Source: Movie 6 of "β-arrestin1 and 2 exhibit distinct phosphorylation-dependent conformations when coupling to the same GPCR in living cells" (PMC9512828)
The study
The authors compare how the two adaptor proteins β-arrestin1 and β-arrestin2 behave with the same receptor, the parathyroid hormone 1 receptor (PTH1R), in living HEK293-derived cells. They vary the receptor's phosphorylation, remove the kinases GRK2, 3, 5 and 6, or delete the arrestin finger loop (dFLR).

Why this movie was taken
It belongs to a set of six live confocal movies of cells stimulated with the hormone fragment PTH(1-34) (100 nM in the matching still images). The file has no detailed caption; from its place in the series it is probably normal β-arrestin2 in cells lacking the four GRKs, but this is unsure and it could be another condition, such as the dFLR mutant. By the paper's colour scheme, blue is PTH1R-CFP, green is β-arrestin-YFP and red is Rab5-mCherry, an early endosome marker. Single merged view; printed clock 0 to 780 s, 27 frames, so about 30 s apart. When the hormone was added is not stated. Scale bar 10 µm.

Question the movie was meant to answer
Where are the arrestin, the receptor and the endosome marker in the cells, and does the position of any of them change during the recording?

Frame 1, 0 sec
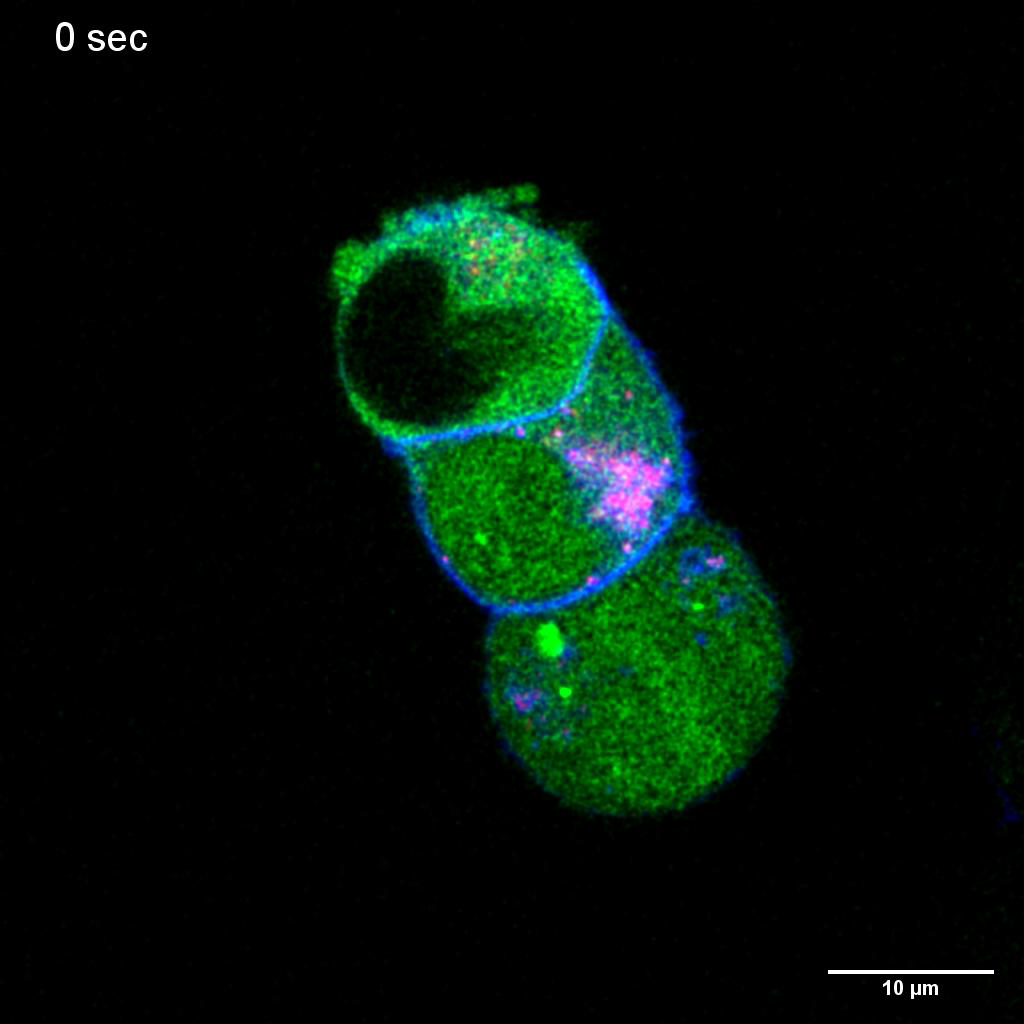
These three contacting HEK293-derived cells carry the parts of a receptor shut-off and internalisation pathway. PTH1R is a Gs- and Gq-coupled receptor. Normally, hormone binding lets GRKs phosphorylate its tail; cytosolic β-arrestin then binds, quenches G-protein coupling and brings in clathrin and AP2, and the receptor enters Rab5-positive early endosomes, often with arrestin still attached. If the GRKs are absent here, as is probable, the movie tests how far arrestin can go without their phosphorylation.

At clock zero, PTH1R mainly lines the plasma membrane, strongest around the middle cell and at its contacts, where two membranes add together. The middle cell also holds receptor in a compact Rab5-rich cluster beside its nucleus, and single Rab5 endosomes already line both contacts. These are probably constitutive uptake or newly made receptor: sibling movies show comparable clusters at their first frame, even one whose arrestin never responds.

Arrestin is still diffuse, as before a response, and not clearly concentrated in the cluster. It fills what appears to be the middle cell's nucleus, which is unexpected for β-arrestin2, normally excluded from nuclei by an export signal (PMC7956682), so the construct remains uncertain. The lowest cell has little surface receptor and a few bright arrestin clumps lacking obvious receptor or Rab5, possibly overexpression aggregates. The upper cell has surface blebs and a large arrestin-poor space, probably its nucleus, though a vacuole is possible.

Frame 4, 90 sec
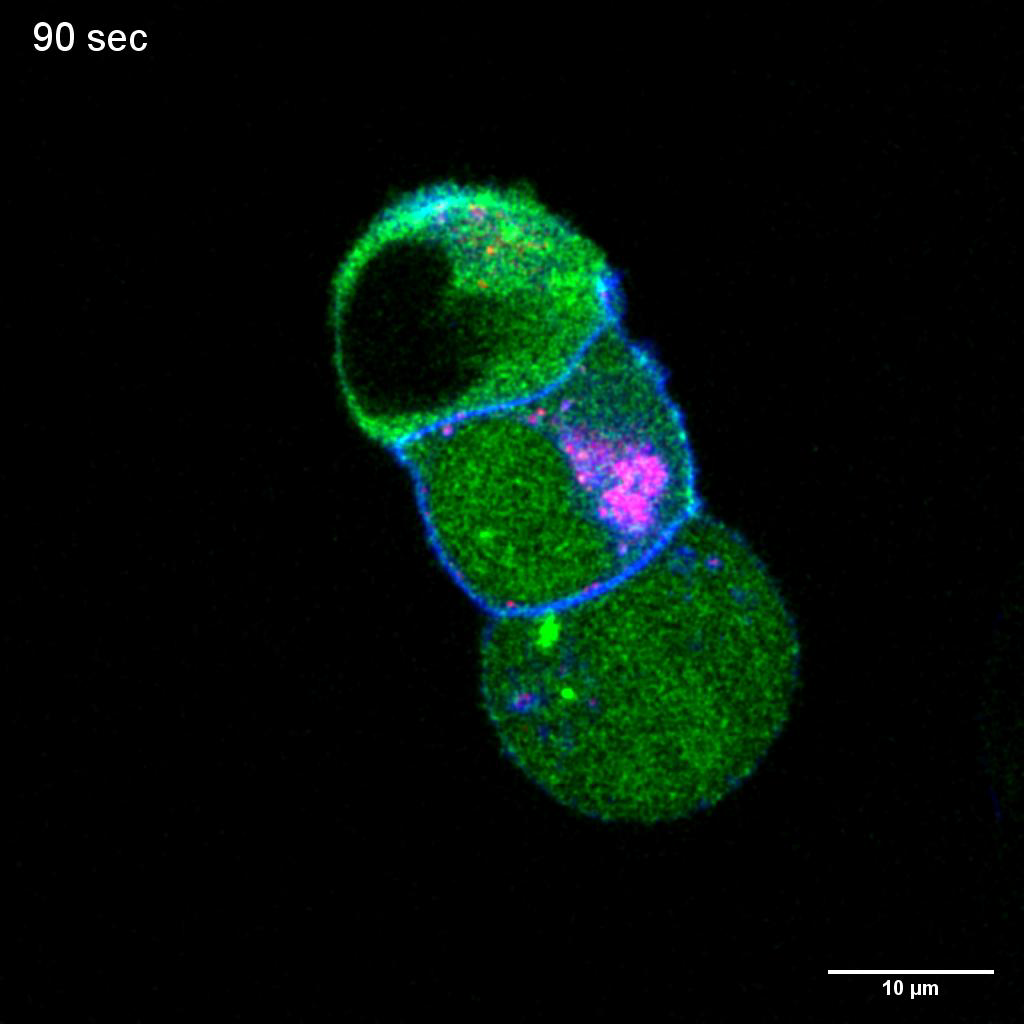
Arrestin now appears to be moving from the cytosol to the receptor-bearing plasma membrane, most clearly after about 30 seconds. In the middle cell, it begins to overlap PTH1R in patches along the free edge, while its cytoplasm loses some diffuse arrestin. The lowest cell also gains faint, dotted arrestin-receptor overlap around its rim, and the upper cell's receptor-rich cap strengthens. Changes in all three cells suggest that the hormone is already acting, although a small focus shift could contribute to the upper cell's change.

If GRKs are absent, arrestin is probably engaging the activated receptor core, helped by basal or PKC phosphorylation. PTH1R still lines the surface, so substantial internalisation is not evident. The Rab5 cluster stays beside the nucleus without gaining arrestin, so its receptor probably predates this recruitment. Small Rab5 endosomes shift along the contacts, consistent with ordinary trafficking. Nuclear arrestin and the lowest cell's largest clumps persist, apparently outside this responsive pool. The upper cell's blebs largely flatten, probably through cortical retraction.

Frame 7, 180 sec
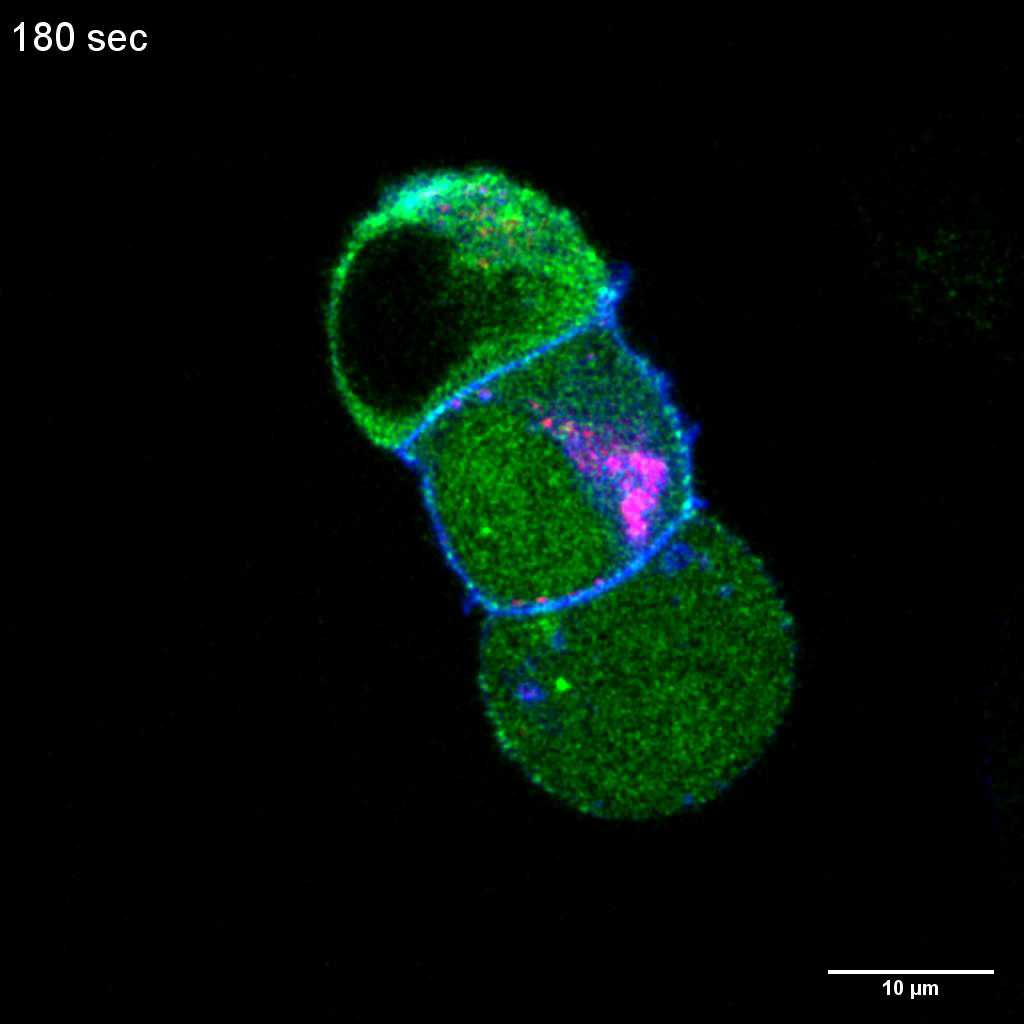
Arrestin continues to build up at receptor-bearing membrane, now more evenly around the cells, so the recruitment is sustained rather than a brief pulse. In the middle cell it increasingly overlaps PTH1R along the side facing the medium and the contact with the upper cell. Its cytosol has lost about a third of its arrestin since the start, while its nucleus has lost only about a tenth, so the cytosolic pool supplies the membrane and the nucleus exchanges slowly or holds arrestin. The lowest cell's rim carries clearer arrestin-receptor dots, possibly clathrin-coated pits, although no pit marker is present.

Endocytosis still lags: PTH1R stays at the surface, and the Rab5 cluster gains no obvious arrestin. That cluster narrows, probably through endosome rearrangement or a focal shift. In the lowest cell, a ring-like receptor vesicle near the contact lacks evident arrestin and has been there since the start, so it is not new hormone-driven uptake.

The middle cell extends small receptor-rich, arrestin-poor protrusions, suggesting local actin remodelling. The lowest cell's largest arrestin clump shrinks after 90 seconds and is mostly gone by 180; it may have dispersed or left the focal plane.

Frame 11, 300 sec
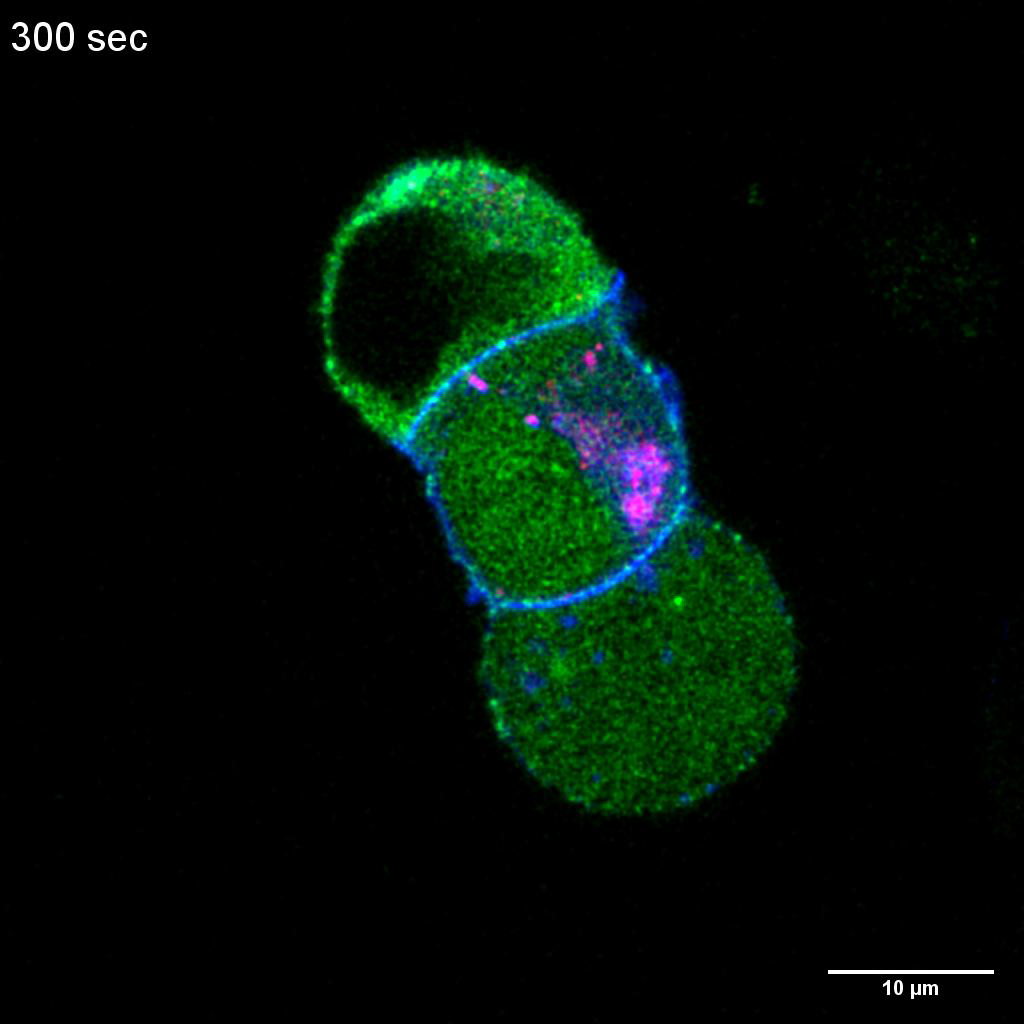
The middle cell's Rab5-receptor endosomes become larger and more distinct away from the main cluster, but this is weak evidence for new uptake. Small ones lay along both contacts and beside the cluster from the start, and their number has not clearly risen. A spot brightens just inside the contact with the upper cell by 210 seconds and then moves inward, others gather toward the free corner by 240-270 seconds, and one is distinct at the nuclear edge by 300 seconds. None clearly carries arrestin. If these hold newly internalised receptor, arrestin probably leaves at or soon after endocytosis; older endosomes growing and moving are at least as likely. In cells lacking the four GRKs, other work found slight arrestin movement to the membrane, and reported a PTH-induced rise in receptor-Rab5 overlap only where GRKs were present (PMC8795447).

PTH1R and overlapping arrestin dots still line the membrane. By 300 seconds the middle cell's cytosolic arrestin has fallen to about half its starting level, with the nucleus little changed. In the upper cell, the cap becomes compact and richer in arrestin relative to receptor, perhaps through continued recruitment or membrane folding. Its own Rab5 pool fades to about a third, probably by leaving the focal plane. The lowest cell's largest original clump is no longer distinct, and a different compact clump comes into view near the contact.

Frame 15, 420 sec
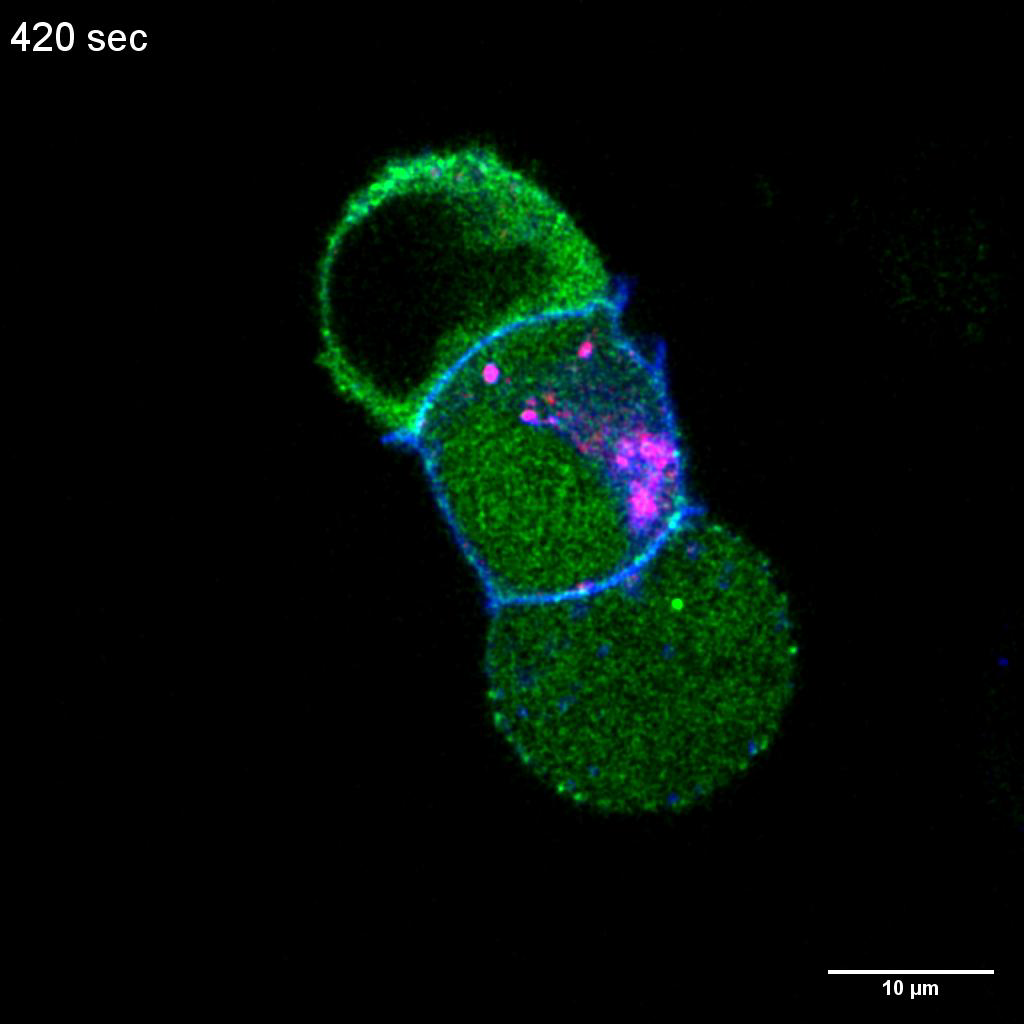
The middle cell's separate early endosomes are growing, probably by Rab5-driven fusion. Beside the upper contact, a second Rab5-receptor spot appears at the membrane by 330 seconds, a doublet sits farther inside at 360, and one larger rounded endosome, about 0.9 square micrometres in section, remains at 420. The endosome at the nuclear edge also enlarges and keeps a receptor-rich side, which could be a sorting domain or an adjoining vesicle. The spot at the membrane could be fresh uptake, but merging of older peripheral endosomes would look the same.

Arrestin still does not visibly join these endosomes or the main cluster, while its overlap with PTH1R persists at the plasma membrane, most strongly at the contacts. That fits separation around internalisation, with most receptor still at the surface.

The lowest cell's rim dots become more arrestin-dominated, and several can be followed for more than three minutes as they slide together around the rim, so the cell is probably rolling slowly. Dots this lasting look more like stable clusters than pits that pinch off quickly. The cell's larger internal receptor vesicles fade or leave focus. The upper cell's compact cap spreads into a rough, dotted rim, and its Rab5 pool is almost gone from the section; both together suggest the focal plane is passing through a different level of that cell. Receptor-rich spikes form at the middle cell's contact corners, probably through actin remodelling.

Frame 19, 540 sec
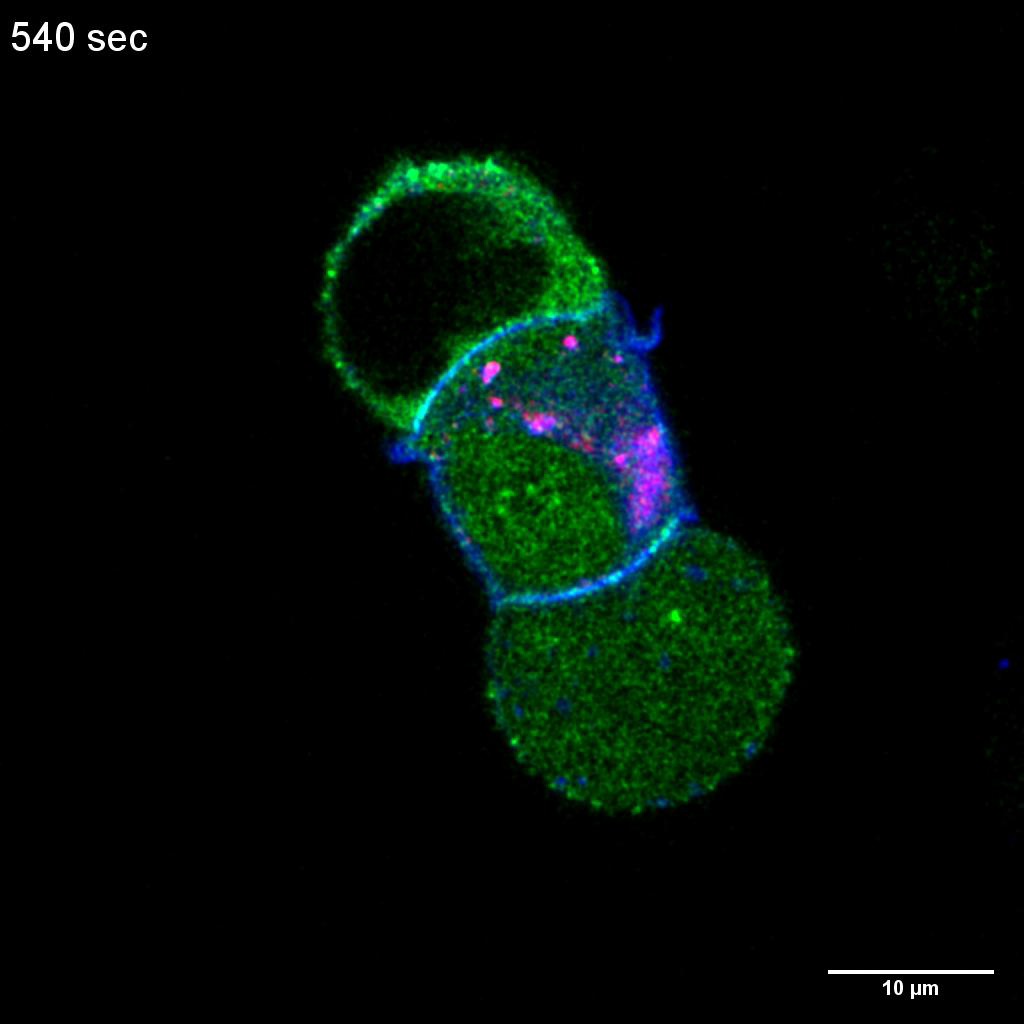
The middle cell's arrestin overlap with PTH1R is becoming uneven: it persists along both cell contacts but weakens along the free edge beside the main cluster, where receptor now dominates. Arrestin may be leaving receptor there, as a weak complex would allow, but tilt or drift of the focal plane could contribute, and arrestin in the neighbours' membranes may add to the signal at contacts.

Nuclear arrestin shows one clear focus by 480 seconds and several by 540. A single focus was visible at another site in this nucleus during the first three minutes and then vanished, so such bodies may have been present all along. The nucleus also shrinks in section through this interval, which suggests a different plane through it and makes focal drift a real alternative to new assembly. They could be condensates or arrestin at nuclear bodies; nothing links them to receptor.

Inside, the endosome at the nuclear edge becomes an elongated, receptor-rich group, suggesting docking or fusion, and the main cluster turns more receptor-dominated, perhaps as membrane matures past Rab5 or leaves focus. Neither clearly gains arrestin. At the upper contact corner, a receptor-rich, arrestin-poor spike lengthens by 480 seconds, then curls, like a flexible filopodium or retraction fibre.

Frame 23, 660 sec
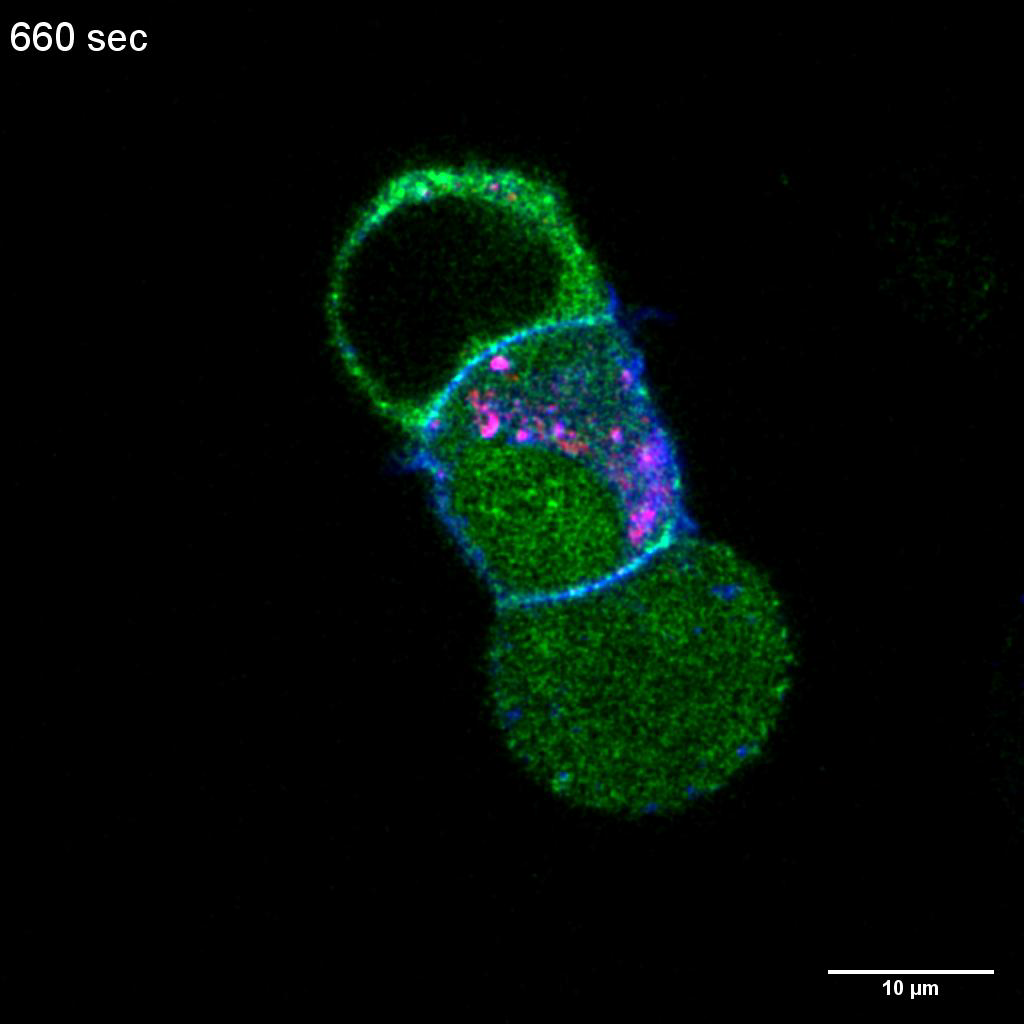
Early endosomes in the middle cell are spreading and reorganising, and more Rab5-receptor structures now lie between the upper contact and the main cluster. Near the nucleus, small endosomes line up by 570 seconds and become a curved, hook-like structure by 600-660, consistent with tethering, fusion or tubulation. The elongated group on the nuclear edge splits into separate spots by 630, and the main cluster also breaks into distinct spots. Transport along microtubules could disperse it, though fresh uptake or a focal change could add spots. Arrestin still does not clearly accompany them.

At the surface, arrestin-receptor overlap persists at both contacts. A small patch returns on the free edge beside the main cluster by 630-660, so arrestin can still bind there, but the edge as a whole stays weaker than during the first five minutes. Some of the lowest cell's rim dots become less distinct while others stay in place. The compact arrestin clump that came into view near its contact with the middle cell around 240-300 seconds fades from 570 and is nearly gone by 600, probably leaving the section or dispersing.

Nuclear arrestin foci persist through 630, then look weaker. The receptor-rich spike shortens by 600, probably by retraction or folding, leaving a faint, thin strand.

